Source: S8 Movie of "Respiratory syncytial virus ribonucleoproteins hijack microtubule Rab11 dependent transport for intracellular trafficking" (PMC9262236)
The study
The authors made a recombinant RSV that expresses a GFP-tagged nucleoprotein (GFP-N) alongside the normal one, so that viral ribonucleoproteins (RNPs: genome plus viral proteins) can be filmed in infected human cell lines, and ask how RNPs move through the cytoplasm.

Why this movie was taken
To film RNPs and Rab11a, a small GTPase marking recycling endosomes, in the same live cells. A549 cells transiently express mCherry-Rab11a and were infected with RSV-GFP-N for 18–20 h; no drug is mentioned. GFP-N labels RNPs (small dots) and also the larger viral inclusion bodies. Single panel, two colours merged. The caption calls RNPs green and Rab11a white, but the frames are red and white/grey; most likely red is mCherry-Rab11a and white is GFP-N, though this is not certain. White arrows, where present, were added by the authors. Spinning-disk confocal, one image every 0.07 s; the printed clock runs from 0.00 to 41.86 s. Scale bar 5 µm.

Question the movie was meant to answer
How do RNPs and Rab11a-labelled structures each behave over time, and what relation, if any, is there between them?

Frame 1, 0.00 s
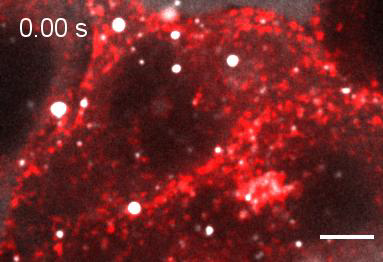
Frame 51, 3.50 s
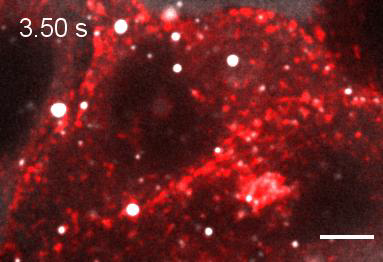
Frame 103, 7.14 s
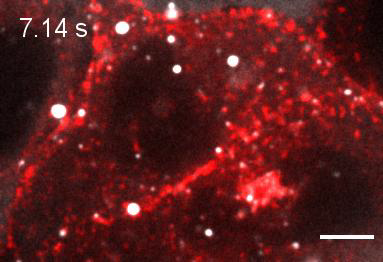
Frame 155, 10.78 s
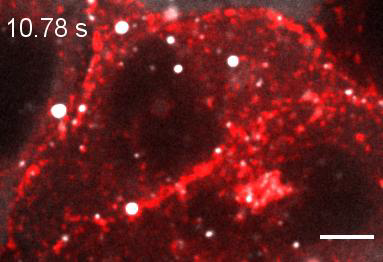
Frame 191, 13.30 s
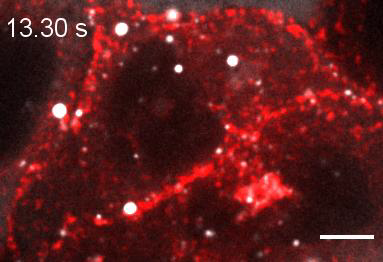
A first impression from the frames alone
A loose GFP-N patch condenses and brightens next to a mature inclusion body that does not absorb it. Seen: a barely visible haze at the start is a compact, mottled patch with some Rab11a signal by the end, gaining mostly after about 16 s. The adjacent round body stays smooth and separate and may look slightly smaller late on. Established: inclusion bodies are liquid-like condensates that can fuse. Inference: an irregular, non-fusing patch could be RNPs gathering on a membrane cluster, a body forming, or material passed from the neighbour. A structure rising into focus is the main alternative, and the neighbour sinking at the same time would favour it.

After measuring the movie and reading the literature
Viral protein clump probably drifts into focus
In one cell, a faint cloud of a respiratory virus's nucleoprotein becomes a compact bright clump in about 40 seconds, most likely because an existing clump moved into focus; a body in another movie of the paper smears out and partly re-sharpens through the same range of sizes.

The deciding test, total GFP-N through depth, cannot be run: S8 appears to be a single plane, merged, clipped and compressed. What follows concerns 1 patch in 1 cell.

The first reader saw a real change. A broad GFP-N haze beside a round inclusion body becomes a small mottled clump in 42 s: radius of gyration falls from about 1.0 to 0.6 um and the peak rises 4.3-fold. Measured with a wide aperture, total signal rises 1.65-1.9-fold, while other GFP pools bleach to 50-60%.

The neighbour explains nothing. Three other saturated bodies also shrink at a fixed threshold, its edge width is stable, and it dims like two other bodies. There is no evidence that it feeds the patch, nor that it sinks. Rab11a is slightly enriched late, so it is unlikely to be the cause.

Does material gather, or does a clump come into focus? The inner patch gains about four times what its rim loses, and no stream of particles is seen in the frames viewed. The best control came from S1. There a compact body spreads into an arc-shaped haze (radius of gyration 4.7 to 10.9 px), loses about two thirds of its signal, and then partly re-compacts to 6.5 px while regaining signal. The return leg covers nearly the same sizes as the S8 patch. A second S1 body goes from ring to spot. Reversible loss and recovery fits axial movement better than dissolving and reforming, though this too is inferred. S9 holds a static haze of equal size.

Several measurements go against me. Simple blurring of the final clump fails before frame 290; a uniformly shrinking copy fits better at 9 of 10 times, and lobes draw together. The two bodies that blur in S8 itself widen only about 1.2-fold, against 1.6-fold for the patch. Four tracked bodies show no matching focus change, so the patch would have to move alone. The S1 example shows that an arc-like haze can shrink on its way back to a compact image, which weakens but does not remove these objections.

I put focal entry at about 80% and true compaction, alone or combined, at about 15%. Compaction was established in 0 of 5 other movies opened. The paper does not mention the patch in the text, figures or review files examined. The nearest opened work, on rabies Negri bodies, already shows liquid viral bodies that fuse with each other and do not mix with adjacent granules. Nothing new is established here.

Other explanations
(a) Genuine compaction of a loose RNP/N cluster, with recruitment: ~15%, alone or combined with rising. For: the shrinking copy beats blur at 9 of 10 times; the two main lobes go from ~13 px apart (frame 250) to ~9 (330) to merged (370). Against: no sufficient in-plane source; S1 haze also contracts as it re-sharpens. The shrinking-copy fit implies inconsistent amounts (2.7, 1.5, 0.5, then ~0.8-1.0), so it is not a clean conserved contraction.
(b) Transfer from the neighbour: <3%. Dimming matches other bodies; no detrended link. Small transfers cannot be measured because it is saturated.
(c) Whole-field focus drift as sole cause: <3%.
(d) Rab11a membrane cluster driving it: ~2%; signal weak and late. Co-movement of Rab11a with the cluster is untested.
(e) Display or compression artefact as cause: excluded; background falls while the patch rises.

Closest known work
Nearest opened: PMC5498545 (passages): rabies Negri bodies are liquid, fuse on contact, and do not mix with adjacent stress granules. Same: live viral condensate beside a non-mixing neighbour. Differs: other virus, P label, no haze-to-clump event in the passages read.
PMC7512546 (opened, passages): RSV N and P make liquid droplets; cites fusing IBs. Differs: no irregular patch.
PMC5601476 (opened, passages): live RSV granules inside IBs grow and merge; M2-1 label, imaged every 3-5 min.
PMC5610308 (opened, passages): RSV RNP granules merge with glycoprotein vesicles; no compaction beside an IB.
PMC10695400, PMC6456594 (not opened, abstracts): influenza RNP/Rab11a liquid inclusions.
What is left as new: nothing established; only one unexplained shrinking pattern.

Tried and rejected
First accounting used a 17 px aperture and overstated the gain; redone wider. Peak tracking was contaminated by a crossing RNP; a fixed core was used. The first blur/zoom optimiser crashed and was replaced by a grid search. An earlier blur fit fed weaker masks and was not relied on for R2. The high-frequency focus metric was inconclusive because background falls. In S8 the blurring bodies are an imperfect control: right direction, too little widening. S6 was opened three times by mistake and first mislabelled S11.

